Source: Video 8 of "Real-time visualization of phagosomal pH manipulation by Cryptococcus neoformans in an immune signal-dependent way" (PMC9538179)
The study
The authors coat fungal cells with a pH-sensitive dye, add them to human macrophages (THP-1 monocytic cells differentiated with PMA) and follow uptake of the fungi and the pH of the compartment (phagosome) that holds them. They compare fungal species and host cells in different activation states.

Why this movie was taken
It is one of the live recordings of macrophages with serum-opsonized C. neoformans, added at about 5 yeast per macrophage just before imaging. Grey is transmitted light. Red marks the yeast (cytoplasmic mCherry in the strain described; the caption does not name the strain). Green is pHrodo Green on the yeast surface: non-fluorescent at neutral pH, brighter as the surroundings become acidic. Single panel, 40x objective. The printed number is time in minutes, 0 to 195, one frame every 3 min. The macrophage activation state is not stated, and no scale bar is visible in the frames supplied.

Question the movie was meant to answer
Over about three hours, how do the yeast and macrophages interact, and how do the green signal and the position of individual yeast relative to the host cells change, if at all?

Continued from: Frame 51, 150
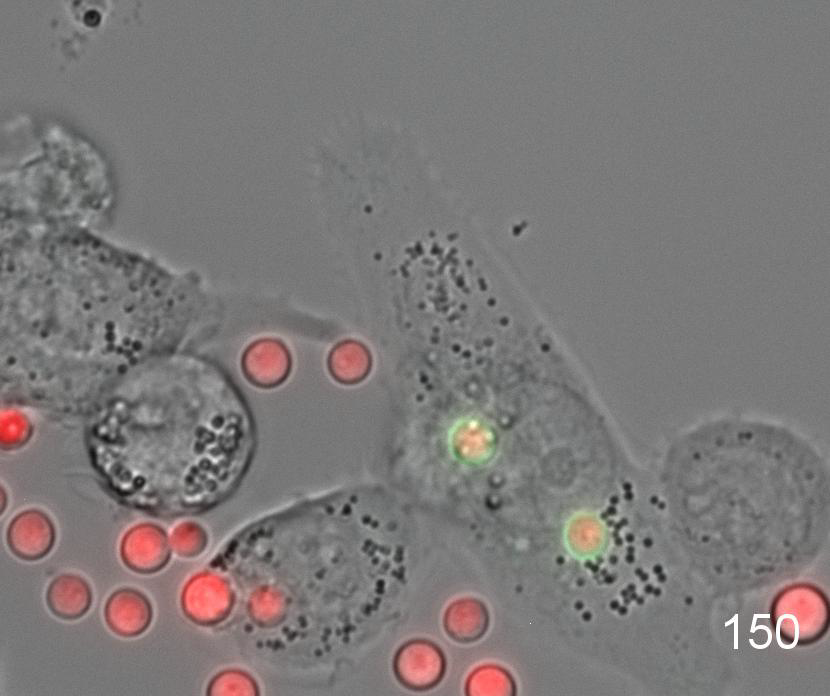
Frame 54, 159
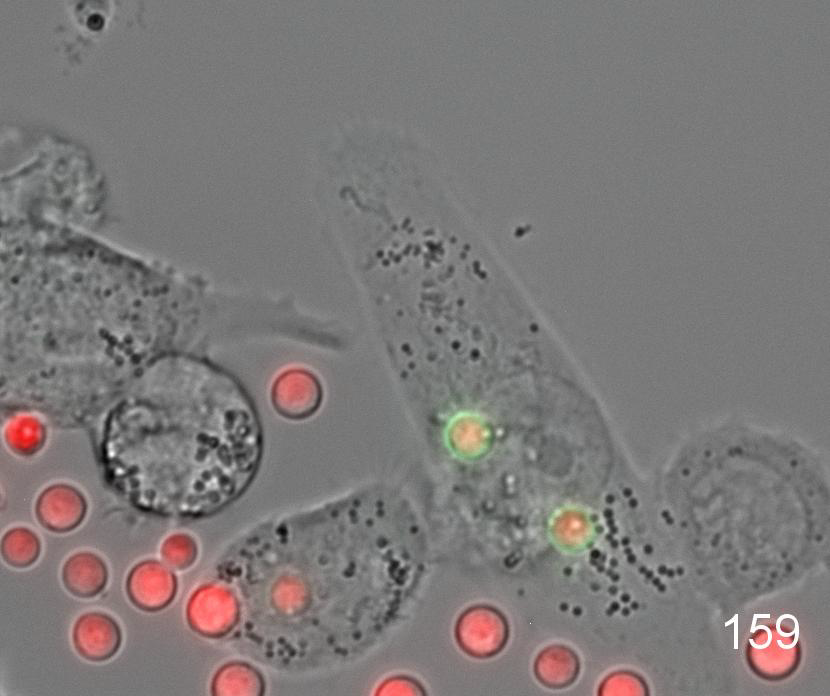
The oval macrophage carries its smaller yeast deeper, and its compartment may be starting to acidify. The yeast ends nearly half a yeast diameter further from the larger partner, which remains outside the cell tip, so this is movement within the cell rather than the cell shifting as a whole. At 159 min the yeast first shows a very faint, incomplete pHrodo rim. If the rim persists, a sealed phagosome becomes likely, repeating the order seen twice in the long macrophage: inward movement, then detectable acidification. One frame this weak cannot settle it.

The long macrophage retains both yeast with bright pHrodo rims and mCherry, so acidity persists without visible expulsion or destruction. Its body narrows to a straighter flank, and a curled fold appears near its fringed end at 159 min, probably from cortical actin remodelling.

The unequal pair near the oval cell's tip pivots without entering. One strongly mCherry-positive yeast stays against the larger rounded macrophage while others drift, perhaps tethered, without pHrodo.

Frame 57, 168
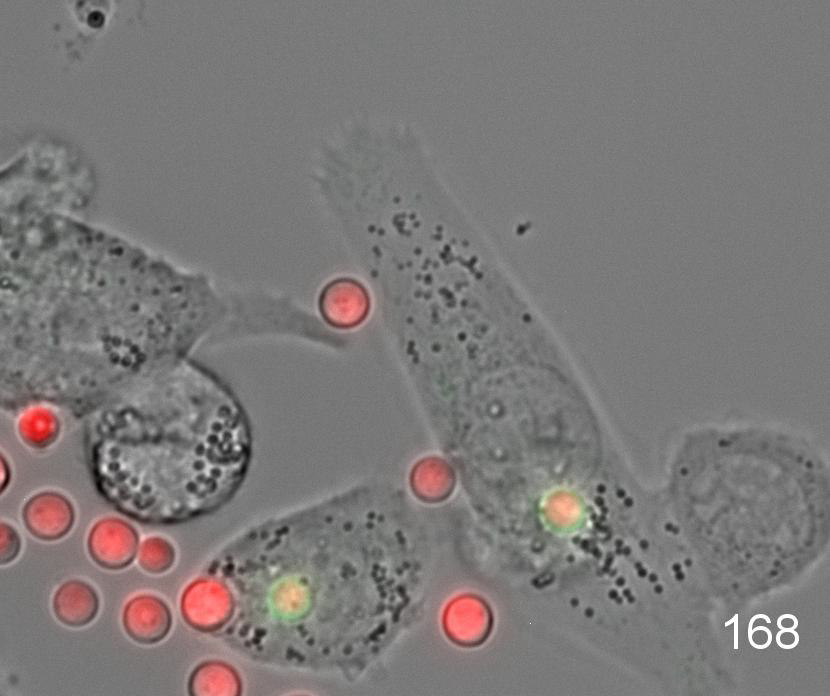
The long macrophage has probably expelled one of its two acidified yeast by non-lytic exocytosis (vomocytosis). The yeast on the side facing the oval cell still carries a bright pHrodo rim at 162 min. By 165 min that rim is gone, and an mCherry-positive, pHrodo-negative yeast sits just over a diameter away at the adjacent margin, with the thick dark rim of a yeast above the focal plane; by 168 min it lies outside and in focus. Fusion of the phagosome with the plasma membrane, probably at the upper surface, would explain this, since opening to the medium would neutralise the yeast surface at once. The exit itself falls between frames, so a drifting yeast arriving as the first left unseen is possible, but the released yeast matches the engulfed one in size and mCherry. mCherry suggests an intact yeast but does not prove viability. The macrophage keeps its outline, nucleus and granules, which argues against lysis. Its other yeast stays acidified beside the granules, so release was specific to one compartment.

The oval macrophage's faint pHrodo rim persists and brightens through 168 min, making a sealed, acidifying phagosome likely there. Its larger partner remains outside without pHrodo.

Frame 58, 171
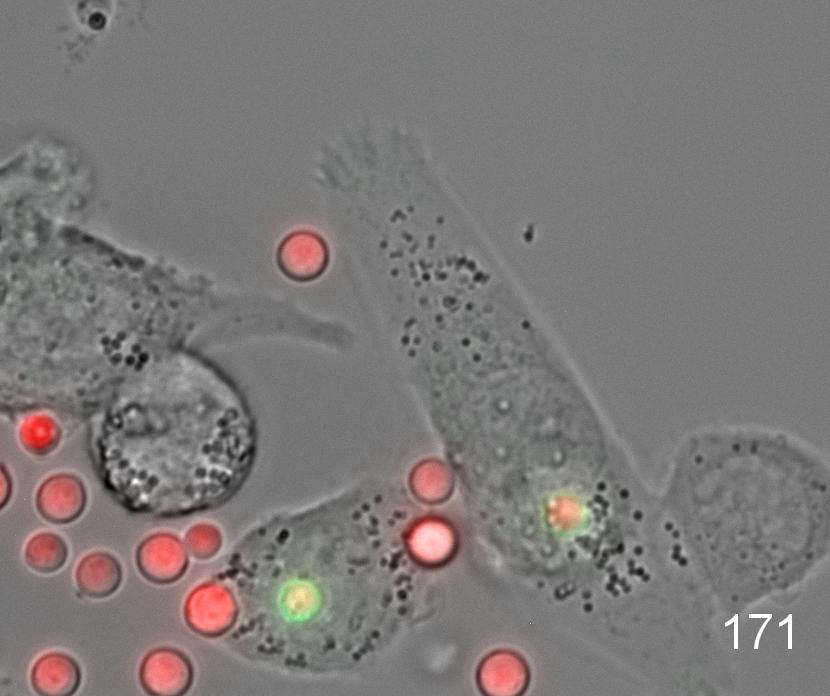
The oval macrophage is now strongly acidifying the phagosome around its smaller yeast. The pHrodo rim, already as strong at 168 min as that on the long cell's yeast, rises by about half again and is nearly continuous by 171 min, while the yeast hardly moves within the cell. This fast gain after the faint start at 159 min fits a sealed compartment with V-ATPase pumping protons faster than they leak. The yeast keeps its mCherry, and the larger partner stays outside without pHrodo.

The yeast probably expelled by the long macrophage remains beside that cell's margin, mCherry-positive and without pHrodo, as expected for a yeast back in neutral medium and perhaps still loosely attached. A second, out-of-focus yeast now lies next to it against the oval cell, probably a drifting arrival. The long cell's retained yeast has a patchier pHrodo rim of almost unchanged strength, with small refractile vesicles against it, so there is no sign yet of a pH rise.

The yeast at the tip of the thin lamella drifts off, another failed contact.

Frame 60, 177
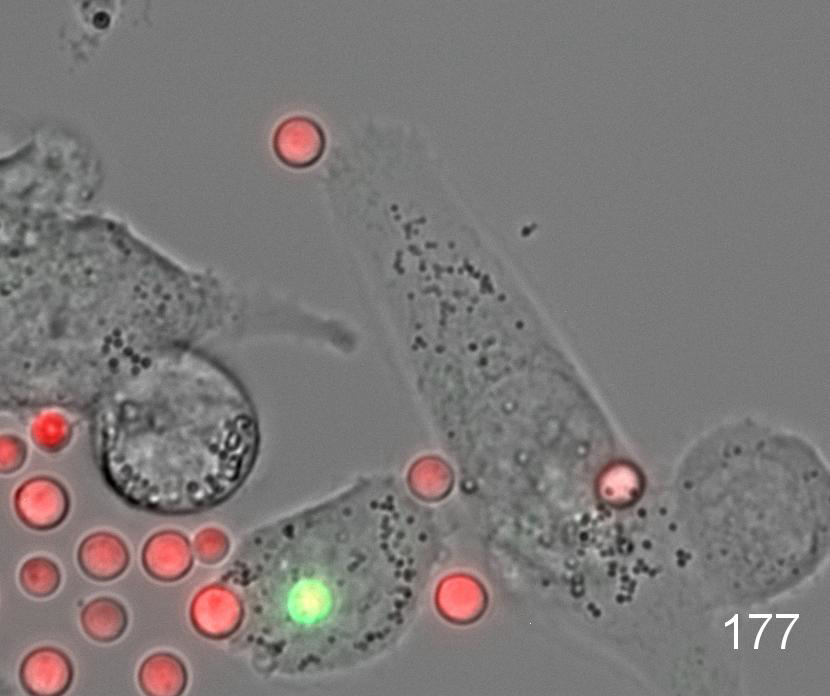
The long macrophage has probably expelled its second acidified yeast, leaving neither of the two it had acidified. The pHrodo rim, still strong at 171 min, is gone at 174 min; in the same interval the yeast shifts by nearly half a diameter and takes on the thick dark rim and bright centre of a yeast above the focal plane. By 177 min it has moved more than a further diameter to the margin facing the neighbouring cell, mCherry-positive. Neutralisation and lifting together fit a phagosome opening to the medium at the upper surface, followed by sideways movement off the cell; which came first cannot be resolved at 3 min per frame. A leaking phagosome is possible, as the yeast still overlaps the margin. The cell's intact nucleus, granules and outline argue against lysis.

The oval macrophage does the opposite: its pHrodo signal intensifies until it saturates the display over the whole yeast, so its phagosome is still sealed and acidic, while the larger partner stays outside and unacidified. That this yeast brightens as the other goes dark excludes a general loss of pHrodo signal.

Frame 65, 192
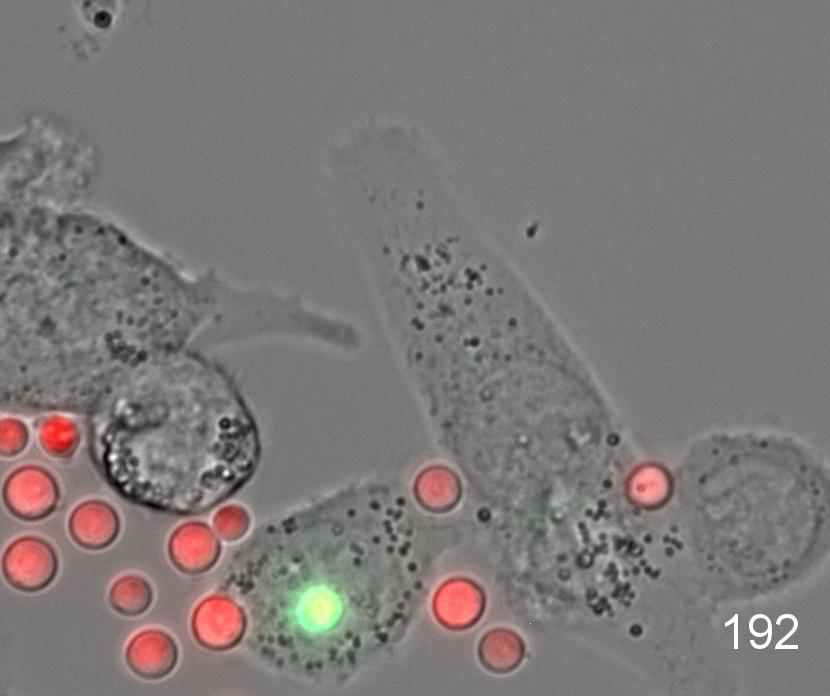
The long macrophage keeps its second released yeast neutral and at its outer margin, strengthening the case for non-lytic exocytosis over a leaking phagosome. The yeast shifts slowly outward by roughly half a diameter, mostly after 183 min, and by 192 min sits in the notch beside the neighbour, outside the thick cell body but still touching the margin. It keeps its mCherry without pHrodo, as expected in near-neutral medium, and a dark rim that suggests it still rides above the focal plane. mCherry retention suggests an intact yeast but does not prove viability. Faint pHrodo specks remain inside the macrophage near the site the yeast left, probably dye or capsule shed into small acidic vesicles. The cell keeps its nucleus, granules and elongated outline, so it has survived both releases without visible lysis. The earlier released yeast stays beside the oval cell, perhaps still tethered, and neither is taken up again.

The oval macrophage keeps its yeast well inside with intense pHrodo throughout, so that phagosome remains sealed and acidic; the outside partner stays unacidified. The strongly mCherry-positive yeast remains against the larger rounded macrophage without evident uptake, while the yeast at the long cell's fringed end leaves by 180 min.

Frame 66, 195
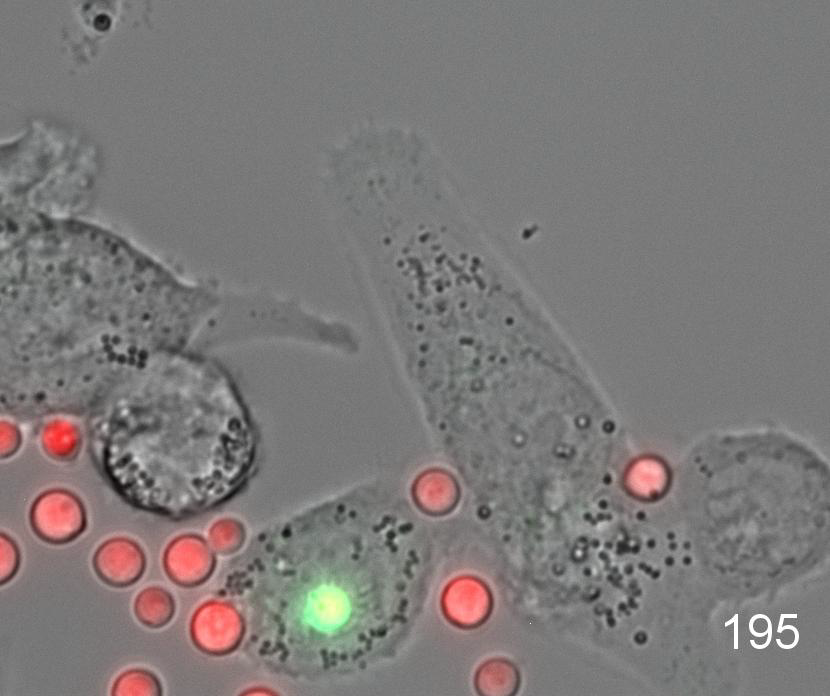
The two macrophages end the recording in opposite states. The oval macrophage still holds its yeast deep inside with intense pHrodo, about 36 min after the first faint rim, so this phagosome remains sealed and acidic. The signal's edge looks more ragged at 195 min, but that could be focus or membrane folding around the yeast and does not show leakage. Its larger partner is still outside and unacidified.

Both yeast probably released by the long macrophage remain beside it, mCherry-positive and without pHrodo, shifting only slightly, and neither is retaken. The host stays intact, and several clear vesicles become distinct near its nucleus, perhaps macropinosomes or a focus change.

Unheld yeast keep drifting past the smaller rounded macrophage, which rearranges its granules without taking any up. Here, then, acidification did not guarantee retention, though three phagosomes cannot show whether acidity influences release.

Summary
Opsonin receptors on the macrophages should hold coated yeast, actin should enclose them, and V-ATPase should then acidify the sealed phagosome. Most contacts failed as yeast drifted past. The long macrophage held one yeast from about 33 min and wrapped membrane around it at 87–96 min; it held another from about 84 min and enclosed it by about 120–123 min. Both moved toward its nucleus. Their pHrodo rose from about 105 and 132 min and then levelled off, making sealed, acidified phagosomes likely. The oval macrophage caught a pair by 60 min and drew in only the smaller yeast, which protruded again at 123–129 min before going deep at 144–156 min. Its compartment became faintly pHrodo-positive at 159 min and intensely so by 174 min.

The long macrophage then probably released both yeast by non-lytic exocytosis. The one facing the oval cell lost pHrodo between 162 and 165 min and lay outside by 168 min. The other lost it between 171 and 174 min, reached the margin at 177 min and lay in the notch outside the thick cell body by 192 min. The host kept its outline and granules, while the oval cell retained its acidified yeast to 195 min.

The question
The movie answers this clearly for signal and position, and partly for mechanism. Yeast outside cells carry mCherry without detectable pHrodo (0, 84 min). Three yeast move inward and gain pHrodo (99–111, 120–135 and 144–171 min). Two then lose pHrodo and end outside an intact host (162–168 and 171–192 min), while the third stays acidic (195 min), so the loss is not a general fading of the dye. In both releases pHrodo is lost, and the yeast lifts above the focal plane and shifts, within one 3 min interval, so the order is not resolved. The first yeast released matches the engulfed one in size and mCherry, although replacement by a drifting yeast is not fully excluded. Sealing and membrane fusion are inferred, pH is not calibrated, and three phagosomes in two cells cannot show whether acidity affects release.

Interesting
First, acidification followed visible enclosure by roughly 10–20 min in all three yeast, whereas contact to enclosure took about 35 to 85 min. Surface binding and cup closure, rather than delayed acidification, probably set the pace. I am fairly sure for the long cell, less so for the oval one, whose cup reopened. A membrane marker would date sealing.

Second, the long macrophage released two yeast about 9 min apart, although their acidification began about 27 min apart. A shared host trigger is possible, or chance; confidence is low. Both left within about an hour and a half of enclosure, early beside the 5–14 h given for most releases in some earlier studies, though another places the peak before 4 h (both reviewed in PMC6935858). Whether the phagosome leaks before it opens is also disputed there. Faster 3D imaging with a medium-accessible dye, plus calcium or actin reporters, would test both points.

Third, the oval macrophage took in the smaller yeast while its larger partner stayed at the edge for over two hours. Size, capsule thickness or uneven opsonin might decide this; the outcome is clear, the cause a guess. Staining capsule and C3 fragments on individual yeast, then scoring uptake by size, would test it.

